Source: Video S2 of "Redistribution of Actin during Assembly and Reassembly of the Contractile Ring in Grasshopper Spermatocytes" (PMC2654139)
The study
The authors use a fine glass microneedle to remodel the spindle of living, dividing spermatocytes of the grasshopper Melanopus femurrubrum, and study how spindle microtubules relate to the distribution of actin and to the contractile ring. The cells are in primary culture, spread as a flattened monolayer on a coverslip under halocarbon oil.

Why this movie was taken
It is the live view of the spindle-folding operation. Before any furrow had formed, a telophase spindle was bent at its equator with the needle, bringing the two poles and the separated chromosomes towards each other; part of the assembling contractile ring was destroyed in doing so. Folding was done before the movie starts. Single panel, digital-enhanced polarization microscopy, no fluorescent label: actin is not marked. In a similar polarization sequence the paper says microtubules appear as black fibres; the caption says chromosomes are visible in the cell interior. Frame interval and scale are not stated for the movie, and no clock is visible in the two frames seen.

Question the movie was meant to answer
After the spindle is folded, what happens to its microtubules and to the cell outline, and does the cell cleave and, if so, where?

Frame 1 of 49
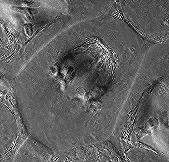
The cell is a grasshopper spermatocyte caught between separating its chromosomes and dividing its cytoplasm. Normally, telophase interzonal microtubules run between the two chromosome sets and, with microtubules reaching the cortex, help position signals such as active RhoA. Actin and myosin II then gather into an equatorial ring, which constricts midway between the poles. Folding uncouples these parts: the poles are brought together, the midzone is displaced, and part of the young ring is destroyed. The test is whether the microtubules can reorganise and specify a furrow again, and where.

The spindle is now a strongly bent arch. Two clumps of chromosomes, with rounded and arm-like profiles, lie near each other at its open end, while dark, birefringent microtubule bundles curve away from them towards the bend on the opposite side. Contrast depends on fibre orientation, so the paler stretches need not lack microtubules. The granular cap outside the bend is probably mitochondria, which line the spindle in these cells, carried along with the fold. The cell margin is still broad and smooth, with no ingression beside the bend or between the chromosome sets, so cleavage has not visibly begun. Whatever remains of the actin ring cannot be seen here.

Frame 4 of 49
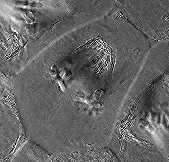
The folded spindle is reorganising without springing open: the two chromosome sets stay about as close together as before, while the microtubule array between them and the bend changes. The two distinct, strongly birefringent arms have become a more diffuse dark field that fills much of the inside of the arch. Interzonal bundles are probably loosening and splaying, with some microtubules turning over or taking new angles. Since contrast follows fibre alignment, this cannot be read simply as depolymerisation.

The presumed mitochondria at the bend are turning. At first most ran across the apex, following the curve of the arch; now many point inward toward the chromosomes as fine threads, and their cap is more pointed. If they follow microtubules, the midzone that crossed the fold is beginning to be drawn out lengthwise, although a slight focus change could also reveal more threads. The apex itself is still pale, so the change there is incomplete. The chromosome set on the limb nearer the straight side margin shows its arms more clearly splayed, perhaps after turning slightly.

The cell margin alongside the other limb has flattened from a gentle curve, but neither side indents. That is a broad change in cell shape, and no cleavage site is evident yet.

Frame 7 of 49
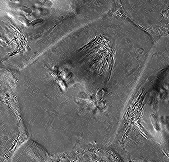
The microtubule array keeps remodelling while the fold holds: the chromosome sets stay close together, and the dark birefringence between them and the bend grows fainter, especially near the chromosomes. A neighbouring cell's spindle still has strongly dark fibres, so a general loss of contrast is unlikely. The interzonal bundles are probably thinning, losing alignment or tilting out of the plane; birefringence alone cannot separate these.

The presumed mitochondria spread from the bend along both limbs as longer, more parallel threads, one reaching almost to the chromosomes on the outer side of one limb. That supports the idea that they follow microtubules, and suggests some remain aligned where birefringence is weak.

A pale strand now stands out across the open end between the chromosome sets. It could be microtubules lying at another angle, or a stretched chromosome arm.

Both flanking margins are nearly straight and neither indents, so any new cortical signal has not yet produced visible ingression.

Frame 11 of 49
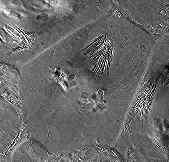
The folded spindle keeps losing birefringence along its limbs while the threads at the bend finish turning lengthwise. The dark limbs fade a little further, leaving a dim patch between the bend and the chromosomes. The apex, pale when fibres crossed it, has become neutral overall, and its threads now run along the line from the chromosomes to the bend. So the midzone is probably changing from an arch that crosses the fold into a bundle lying along it.

The pale strand across the open end has blurred into a broader pale zone, which makes a stretched chromosome arm less likely. In the adjacent cell, fibres running roughly along the line joining our two sets also look pale, so this zone could be microtubules that run directly from one set to the other. It is faint and no stronger than before.

The presumed mitochondria draw back slightly from the chromosomes, reversing their earlier extension, and pack into a compact fan of coarser, parallel threads. They probably follow the microtubules that remain bundled near the bend.

The sets have neither separated further nor rejoined, and their arms remain distinct. No margin indents, so microtubule remodelling is preceding any visible cortical contraction.

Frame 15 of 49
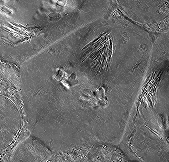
The folded spindle keeps losing birefringence near the chromosomes, while the bend gains it with the opposite sign. Dark contrast between the bend and the chromosomes weakens further on both limbs, so the interzonal microtubules there are probably still turning over or losing their parallel packing. The bend, pale at the start of the movie, is now slightly dark, as expected once fibres lie along the line from chromosomes to bend rather than across it. The pale zone between the two chromosome sets persists but does not strengthen, so a direct microtubule link between them remains a guess.

The presumed mitochondria straighten into longer, smoother threads that converge on a sharper tip at the bend, with a continuous thread along the outer edge. They probably follow microtubules bundled there. The old midzone is thus being rebuilt as a lengthwise bundle rather than preserved as it was folded.

A faint dark streak, parallel to this bundle, shows between it and the long straight margin, probably a few aligned microtubules reaching toward that cortex.

The chromosome sets remain about equally close, so the fold is not recoiling. The margin beside the other limb has become straighter still but does not turn inward, and no furrow is visible on either side.

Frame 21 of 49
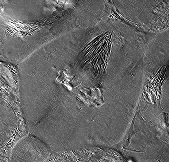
The cortex is now starting to respond, and on the side of the cell where the bend lies rather than between the chromosome sets. The long margin, which had been edging outward, reverses and moves inward near the level of the bend while it bows out beside the chromosomes; later the opposite margin also loses its straight line and turns slightly inward near the bend tip. This paired change probably marks early furrowing by newly recruited or surviving actomyosin, although the neighbouring cells, which are changing shape too, could contribute.

The two limbs are merging into one narrow, tapered bundle, probably microtubules with the thread-like mitochondria lying among them. Its threads reach back toward the chromosomes. Dark contrast deepens most at the former bend and recovers slightly along the limbs, so the reorientation there is followed by tighter bundling. Dark streaks also appear beyond the chromosomes toward the far corner, and those beside the long margin become more obvious; these are probably astral microtubules growing or aligning toward the cortex. The chromosome sets draw about a fifth closer together, so the fold is tightening rather than recoiling.

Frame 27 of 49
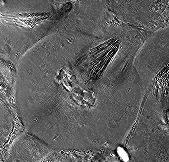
The cell is now furrowing around the bend, not between the chromosome sets. The long margin beside the bundle folds into a sharp indentation, most quickly toward the end of the interval, while the opposite margin turns inward near the bend tip. The two ingressions face each other across the outer end of the bundle, so an actomyosin band has probably assembled there despite the damage to the ring. If it completes, both chromosome sets would stay in one part and mostly cytoplasm would lie beyond the furrow. The neighbour bulging into the long-side indentation might add to it, but not explain both sides.

The microtubule bundle narrows and straightens, its tip advancing between the ingressions. Dark streaks sharpen between it and the long-side indentation and move inward with that margin, consistent with microtubules focusing furrow signals there. Those toward the far corner first strengthen, then lose their sharp lines and blur into a diffuse dark patch. The chromosome sets close the gap and lie end to end as one band, leaving little room for a new midzone between them.

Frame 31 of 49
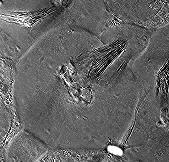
The cell is cleaving off its bend end, and the furrow now cuts in from both sides. The margin near the bend tip, only gently turned before, forms a sharp notch, with the cortex bulging on either side. The long-side indentation also advances, so the gap between them narrows. The main body and the small lobe beyond the furrow both round up, which a neighbour pressing on one side would not explain and which fits contraction by a reassembled actomyosin band.

The microtubule bundle swings slightly and its tip passes through the gap into the lobe, perhaps carried by cytoplasmic flow or gathered by the closing furrow. Streaks beside the long-side indentation darken and now lie almost against it, supporting a local link between aligned microtubules and furrowing cortex.

Both chromosome sets stay together in the main body, so the lobe has no visible chromosomes. The set nearer the long margin takes on a rounder, clearer outline, possibly early nuclear reformation, though slight rotation or focus could look similar.

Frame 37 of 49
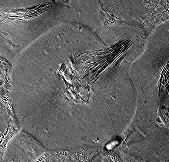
The cleavage furrow is deepening steadily and closing around the bend end of the bundle. The long-side ingression advances most, reaching almost to the bundle, while the opposite notch deepens less. The cell's own edge seems to pinch in ahead of the neighbour's margin, which favours active actomyosin contraction over pressure from outside. The main body's long margin changes from nearly straight to convex, and the small lobe becomes rounder, as expected if constriction redistributes cytoplasm to both sides.

The streaks that lay against the long-side indentation draw in toward the main bundle as the cortex advances. The furrow is probably gathering these microtubules into the neck, much as a ring normally compacts midzone fibres. The bundle's tip extends a little farther into the lobe, while its threads stay splayed toward the chromosomes.

Both chromosome sets remain in the main body. The rounded outline noted earlier has become less distinct, so it no longer supports nuclear reformation. The neck is still open.

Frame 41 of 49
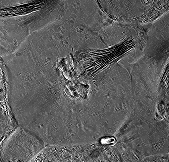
The furrow closes down onto the microtubule bundle and the neck narrows to about the bundle's width. The notch near the bend tip and the long-side ingression now both appear to touch the bundle's flanks, and the dark streak that ran separately along the long side has merged into it. This supports the earlier reading that constriction gathers microtubules into the neck. In Drosophila spermatocytes, peripheral astral bundles that contact the cortex likewise coalesce with interior central-spindle microtubules when the furrow ingresses (PMC8870657). The packed bundle may now resist further closure; separation is not visible.

The rounded main body then relaxes. Its long margin loses its bulge and the far margin develops a kink, while the whole bundle swings round by ten to fifteen degrees, all changing most in the last step. Slackening cortical tension or respreading could explain this, but neighbouring cells shift at the same time, so a recording gap or focus change may exaggerate it.

The bundle's end becomes blunter and sits slightly deeper in the lobe. Both chromosome sets remain together in the main body, so the lobe still contains no visible chromosomes.

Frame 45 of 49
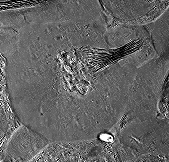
The furrow keeps its grip on the microtubule bundle and compacts it further. The threads now form a waist at the neck, fanning out toward the chromosomes and slightly into the lobe. This probably reflects the ring squeezing cross-linked microtubules into something like the midbody or intercellular bridge of a normal division. The bundle still runs unbroken through the neck, so the lobe has not separated.

The lobe lengthens and turns more angular, and the bundle's tip moves outward with it. The main body also spreads: its far margin loses the kink and shifts steadily outward over several frames. That supports the earlier reading of relaxing cortical tension and respreading, although shifting neighbours may make room for it.

The two chromosome sets pack into a more continuous mass, and their arms gradually become harder to tell apart. Early decondensation before nuclear reformation is possible, but overlap or focus could look the same, and no nuclear envelope is evident. Both sets remain in the main body.

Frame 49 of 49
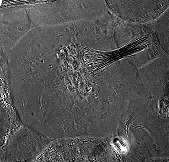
The furrow has closed onto the microtubule bundle and holds there, without cutting through. Cell margins now run up to the bundle on both flanks, and its waist is smoother and concave on both sides. The ring has probably packed the microtubules into a midbody-like neck that resists further closure. The bundle still crosses it unbroken, so abscission is not seen. In Drosophila spermatocytes, the furrow ingresses but abscission does not follow, leaving stable intercellular bridges (PMC8870657), so a lasting connection would not be surprising.

The bundle extends slightly farther into the lobe. Its threads nearest the chromosomes, probably mitochondria among microtubules, become finer and less straight, perhaps as microtubules there disassemble or lose alignment.

The chromosomes soften from recognisable arms to a fine, granular mass. This begins before the last frame, while the bundle's threads stay crisp, so it strengthens the case for decondensation, although contrast and focus also shift in the last frame and may exaggerate it.

After folding, cleavage has thus followed the displaced bundle: both chromosome sets remain in the main body, leaving a lobe with no visible chromosomes. This fits microtubules positioning the furrow, but a ring remnant that survived near the bend could have helped to set the site.

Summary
In a normal telophase cell, interzonal and astral microtubules help position the cortical RhoA signal that gathers actin and myosin II into a ring between the chromosome sets. Here the folded spindle brings the two sets side by side and displaces the midzone to the bend. The frame interval is unknown, so times are frame numbers. From frames 1 to 15, birefringence fades along the limbs near the chromosomes, so the microtubules there have probably lost alignment or turned over. At the bend, threads that crossed the apex turn lengthwise (mostly by frame 7) and contrast passes from pale to dark, so the midzone is rebuilt along the fold rather than kept. From about frame 15 to 27, the limbs merge into a tapered, strongly birefringent bundle, the chromosome sets close up to about two thirds of their former spacing, and the cortex turns inward on both sides of the bundle's outer end. From frames 27 to 41, the furrow deepens, probably by actomyosin contraction, and closes onto the bundle. From frames 45 to 49, the bundle has a compact waist and still crosses the neck. Both chromosome sets stay in the main body, whose outline relaxes, and the chromosomes soften late.

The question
The movie answers this clearly for the microtubules, the outline and the furrow site, but only partly for completion and mechanism. The folded microtubules do not spring back: they lose order near the chromosomes and reorient at the bend (frames 1–15), then bundle there (15–27). The long margin begins to move inward at about frame 15, both sides respond by frame 21, and the cell then furrows across the bundle's outer end rather than between the chromosome sets (21–41). This pinches a lobe without visible chromosomes from a main body holding both sets. At frame 49 the bundle still spans the neck, so cleavage is deep but separation is not shown. Actin is unmarked, so the movie cannot tell a rebuilt ring from a surviving remnant.

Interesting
First, microtubules realign and bundle at the bend before and during the first ingression. Bundling may build a platform that concentrates centralspindlin and RhoA activators; the timing is only suggestive. Depolymerise microtubules locally, or cut the bundle with the needle before frame 15, and see whether furrowing fails.

Second, separate streaks lie beside the long margin by about frame 15, travel inward with the indentation and join the bundle by frame 41. They may be microtubules that deliver furrow signals or actin to that cortex and are then swept in. In Drosophila spermatocytes, peripheral astral bundles contact the cortex and later coalesce with interior microtubules (PMC8870657). I am moderately sure they are microtubules, less sure of their role. Image labelled tubulin and actin together, and sweep the streaks away to test whether that side stalls.

Third, the chromosome sets become one mass and soften in the main body (frames 45–49), while the bundle's threads stay crisp. They might form a single nucleus or two, while the lobe becomes an anucleate cytoplast. I am unsure, because focus and contrast shift in the last frame. Follow the cell longer, with DNA and nuclear-envelope labels.

